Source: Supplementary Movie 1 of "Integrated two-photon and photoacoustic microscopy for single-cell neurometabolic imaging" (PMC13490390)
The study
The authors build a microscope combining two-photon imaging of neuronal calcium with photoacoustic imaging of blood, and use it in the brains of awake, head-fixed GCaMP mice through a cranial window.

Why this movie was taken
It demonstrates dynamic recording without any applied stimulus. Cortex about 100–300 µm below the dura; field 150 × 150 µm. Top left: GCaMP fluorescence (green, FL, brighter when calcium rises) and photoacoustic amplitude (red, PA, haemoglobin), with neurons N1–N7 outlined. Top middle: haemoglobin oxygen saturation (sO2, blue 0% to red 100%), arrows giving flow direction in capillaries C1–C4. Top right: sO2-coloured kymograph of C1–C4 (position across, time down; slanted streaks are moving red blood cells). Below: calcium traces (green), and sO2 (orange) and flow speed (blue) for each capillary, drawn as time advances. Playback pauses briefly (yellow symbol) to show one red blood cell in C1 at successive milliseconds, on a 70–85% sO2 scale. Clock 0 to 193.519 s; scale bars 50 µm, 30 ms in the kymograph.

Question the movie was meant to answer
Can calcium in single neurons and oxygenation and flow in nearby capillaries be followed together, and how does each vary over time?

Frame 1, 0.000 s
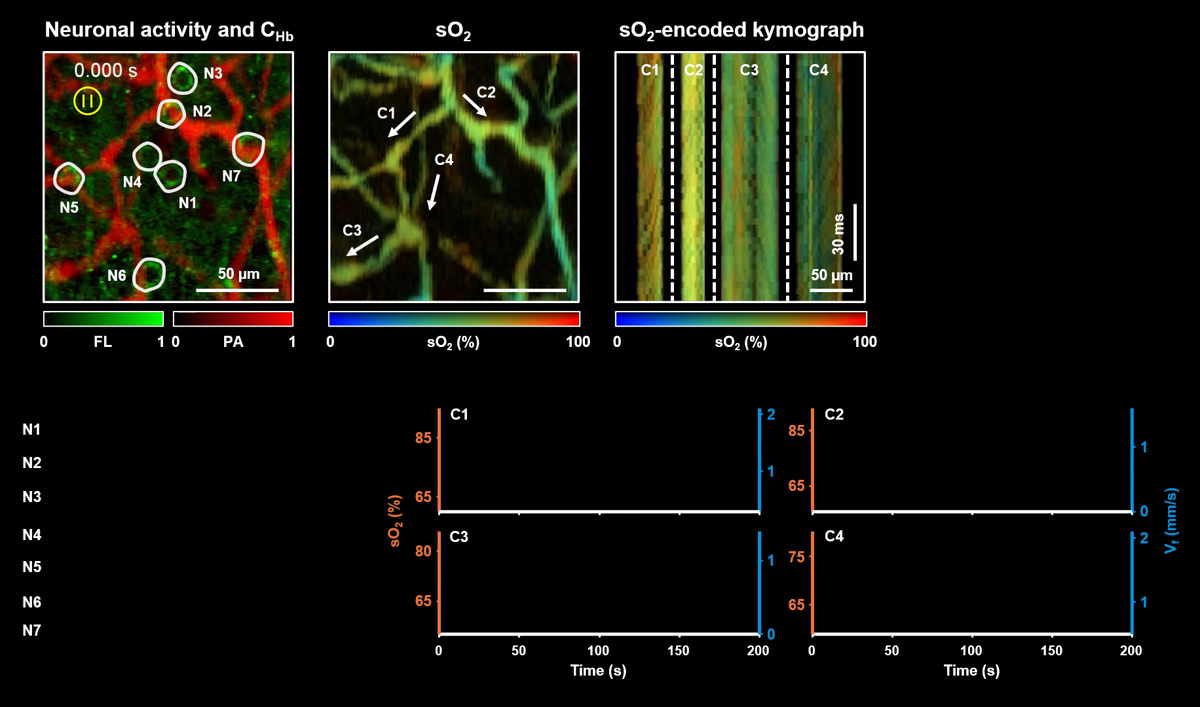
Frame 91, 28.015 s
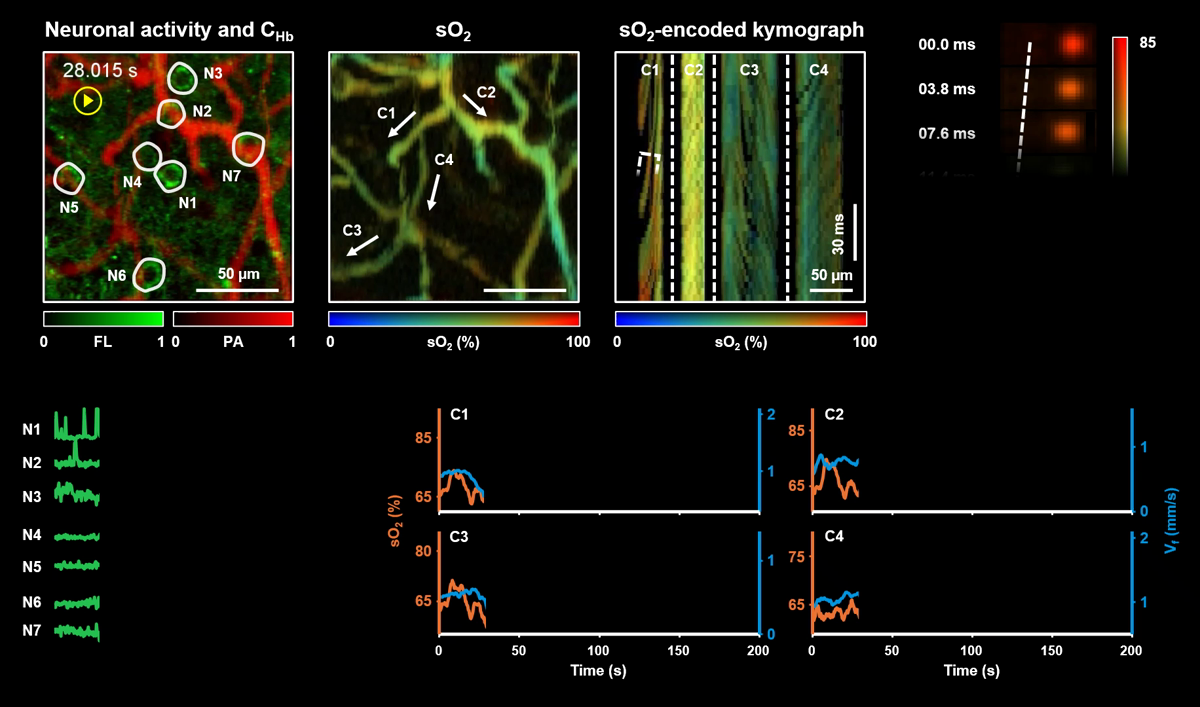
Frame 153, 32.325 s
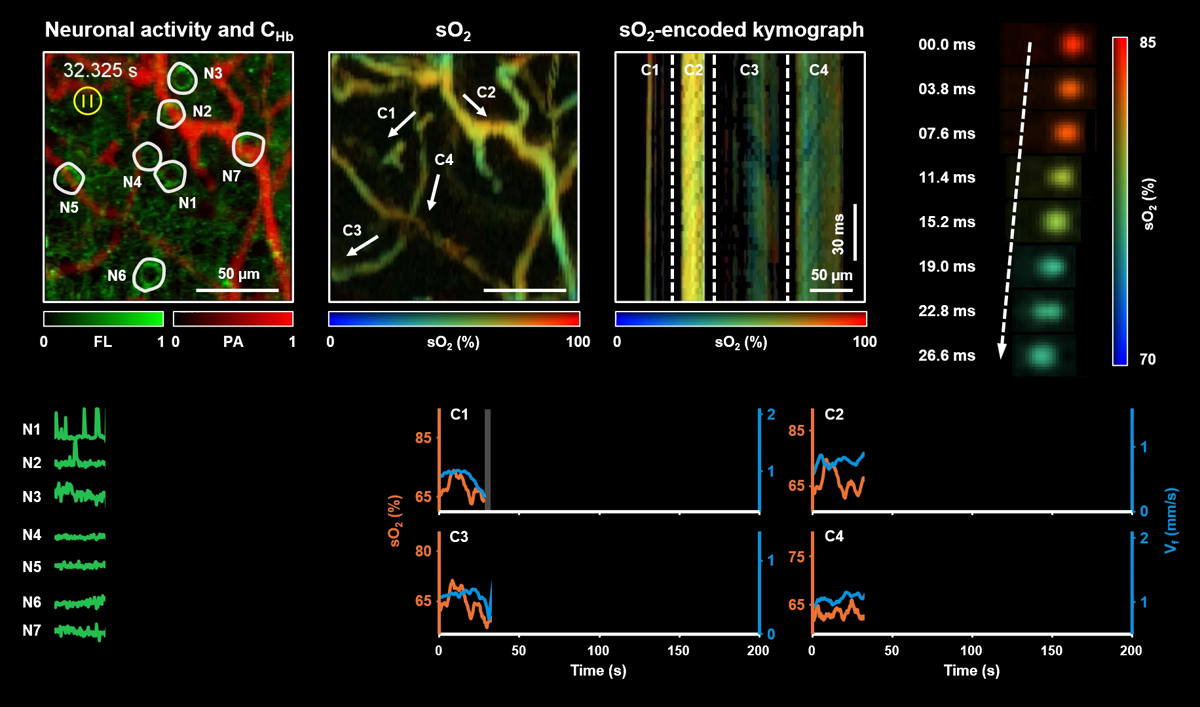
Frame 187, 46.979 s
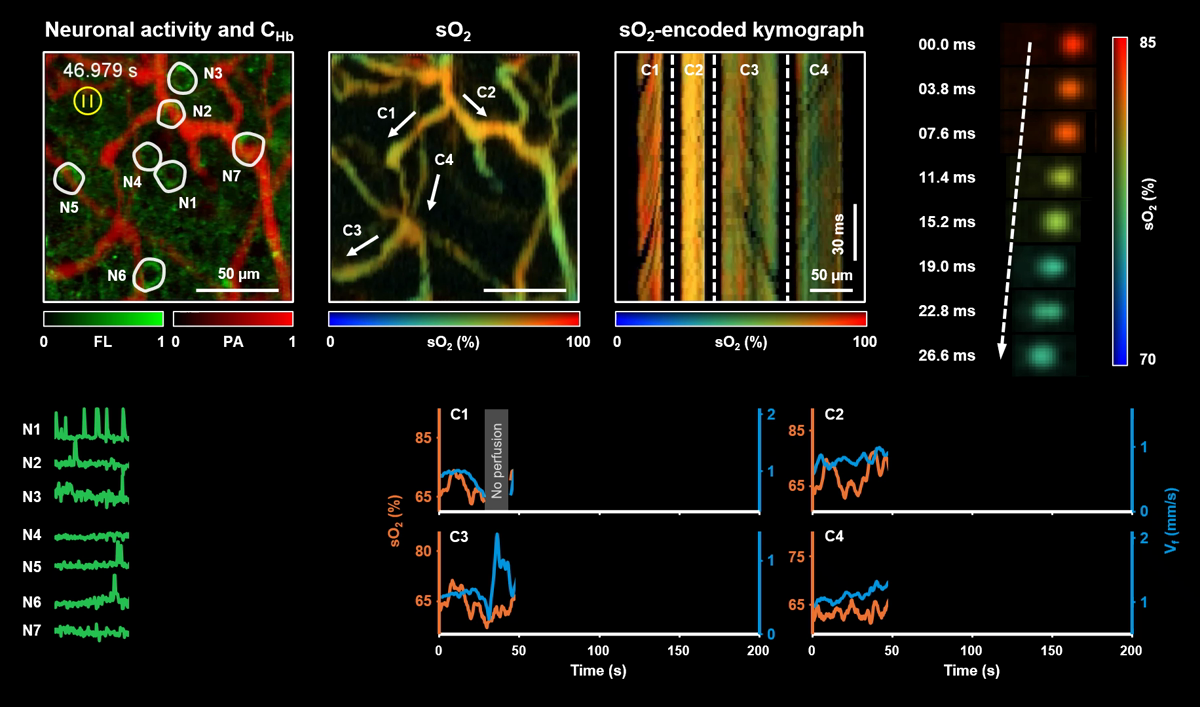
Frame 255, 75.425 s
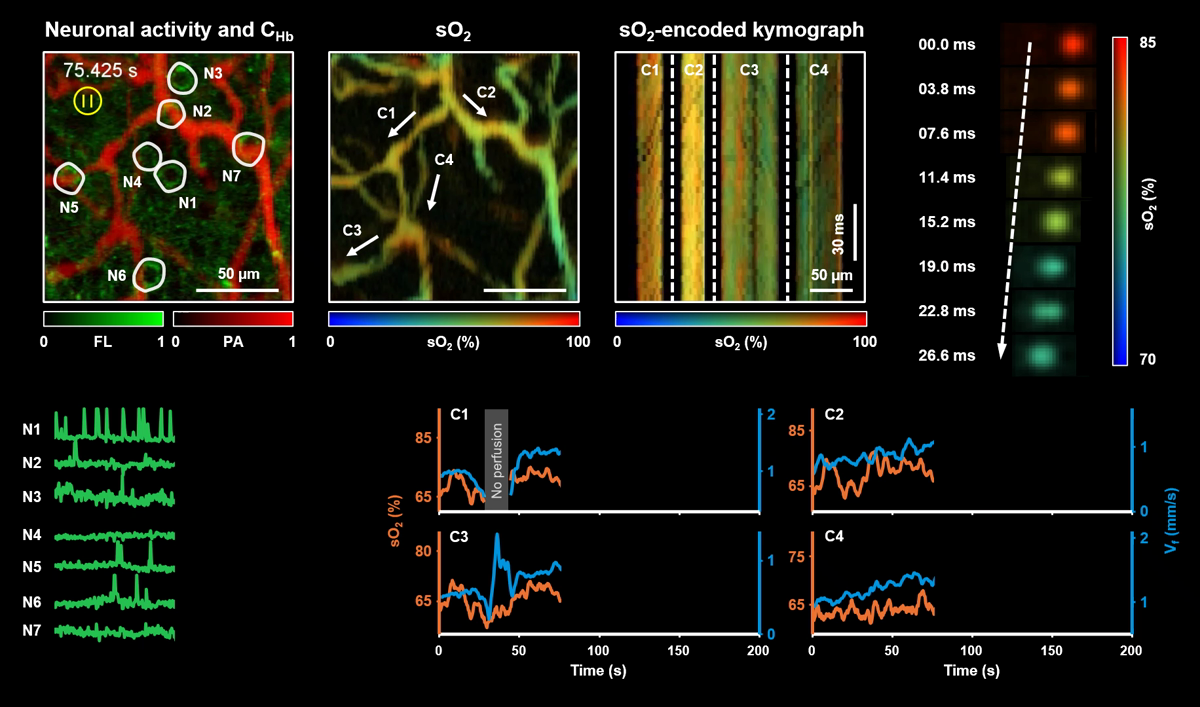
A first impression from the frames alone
C1 slows gradually, stops for about 14 s, briefly passes red cells, empties again, then reopens. Seen: C1 slows from about 1 to 0.6 mm/s while plasma gaps widen. It loses perfusion from about 29 to 43 s, passes a brief red-cell train near 39 s, empties, then refills, while C2 from the same branch keeps flowing. Known: leukocyte plugs and pericyte tone can both stop capillary flow. Inference: slowing before the stop fits progressive narrowing, falling inlet pressure or loss of red-cell entry better than one abrupt plug, while the false restart fits a shifting plug or a nearly closed inlet. No single mechanism plainly explains both. The oxygen readout through onset and release makes this unusual.

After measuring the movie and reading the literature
One brain capillary empties, stutters, then refills
In one event in one awake mouse, a brain capillary slowed over about ten seconds, it and both its branches were then nearly empty of red cells for about twelve seconds apart from one brief train, and flow sped up again over about four seconds, while the neighbour fed by the same parent kept flowing.

The cause of this event cannot be tested here: white cells, plasma and vessel wall were not visible. What can be tested is the sequence, for one event in one capillary of one mouse.

C1 branches off a vessel that continues as C2. It first carries red cells at about 1 mm/s, then slows from about 20 s. The plotted trace falls to 0.58 mm/s. My streak measurement reproduces the baseline (0.97 mm/s) and falls lower, to 0.2-0.4 mm/s at 27-31 s, so the plotted line probably understates the slowing. The fall is not smooth: speed and cell content recover briefly at 29.7 s, and the last emptying, at 31.5 s, happens within one sampling step.

The 'No perfusion' label (28.75-42.5 s) hides structure. Slow trains pass at 29.7-31 s; C1 is almost empty to about 38 s; a train passes at 38.4-40 s; it empties again until 43.5 s, then regains 1 mm/s by about 48 s. The first reader's sequence is right.

It is a vessel event rather than motion: there was no in-plane shift, and parent and C2 stayed bright while C1 and 2 of 2 daughters fell to background. Axial shift was not measured.

Where resistance rose is inferred. C2 largely kept its speed and C1 drained instead of staying packed with cells, which fits a block at or near the inlet. Three measurements speak against a simple inlet closure. The first daughter emptied 4-6 s before C1 and the inlet emptied last. C2 dipped about 10% at 19-25 s. C3, which shares the downstream junction, changed speed strongly at the same time. Low-flow dilution could explain the order, but a downstream or network part is not excluded. The ramps suit a graded closure; the abrupt last step and brief recovery suit a shifting plug. I do not choose between them.

Reopening followed a rise in C2 oxygen (77% at 37 s), but by 6.5 s, when the rise was already fading. This is coincidence until repeated.

The other movies showed 0 of 3 comparable events, with dim capillaries untested. The authors mark the gap; the passages I read do not discuss it, and I could not view Fig. 1 itself. Stalls of about 15 s in awake mice are established (review), most are shorter in faster recordings, and oxygen during them has been measured. What remains is a finely resolved single example. Labelling leukocytes, plasma and mural cells across many stalls is the needed test.

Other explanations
1) Leukocyte plug, leaky or shifting, at the inlet, 40% (part of the 65%). For: commonest published cause; abrupt final stop; passing trains. Against: no cell seen (it would be invisible); prior slowing over about 10 s. 2) Mural-cell narrowing of the ostium, 25% (part of the 65%). For: ramps at both ends. Against: no diameter measured; non-monotonic onset; parent sO2 of 65-77% is not arteriole-like. 3) Downstream obstruction or shifting block in the daughters, 15%. For: first daughter empties first and refills last. Against: both daughters and the junction empty and C1 is not packed; dilution at low flow can give the same order. 4) Network pressure change or red-cell skimming alone, 15%. For: C3 speed changes together with the event (0.30 at 31 s, 1.14 mm/s at 37 s) and C2 dips about 10%. Against: near-stationary cells in C1; C3 could run faster merely because it carries fewer cells. 5) Focus or motion artefact, about 5%. For: axial shift not measured. Against: no in-plane drift, neighbours unchanged, streak slopes change.

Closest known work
Nearest, PMC12340613 (opened): spontaneous stalls in awake mouse cortex with flux and oxygen; same phenomenon and readout, but its sampling could not show whether stalls were continuous. Left as new here: one event followed at 0.4-0.9 s with single-cell streaks, a false restart and the whole branch in view. PMC10495839 (opened): hundreds of capillaries, most stalls under 8 s; no streak speed or oxygen. PMC13334891 (opened in passages): review; Erdener 2019 average about 15 s, Kleinfeld 1998 irregular flow with stalling, so length and irregularity are ordinary. PMC6971292 (opened): precapillary sphincters on penetrating arterioles can stall red cells after spreading depression; other vessel and trigger. PMC9204343 (opened): neural activity aids clearance of injected microspheres. PMC8962364, PMC11537984: search result only, not opened.

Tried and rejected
Structure-tensor speed gave a baseline near 0.1 mm/s against plotted 1.0: rejected, replaced by Radon search. Radon values in near-empty windows (31.5-37.5, 40-43 s) have low quality and random signs and are unused; the 38.4-39.2 s train is itself uncertain (0.16-0.38 mm/s in the right half, 2.2 at quality 0.19 or 0.22 over the whole segment). In-plane drift rejected. Large fall in parent pressure not supported, though C2 dips about 10%. Desaturation inside the stall: too few pixels; first returning cells are redder (red/green 2.1-2.8 against about 1.1-1.2 at 25-28 s), but C2 sO2 was also raised. Earlier draft's '4-6 s after the oxygen peak' withdrawn: flow returned 6.5 s after the 37 s reading.

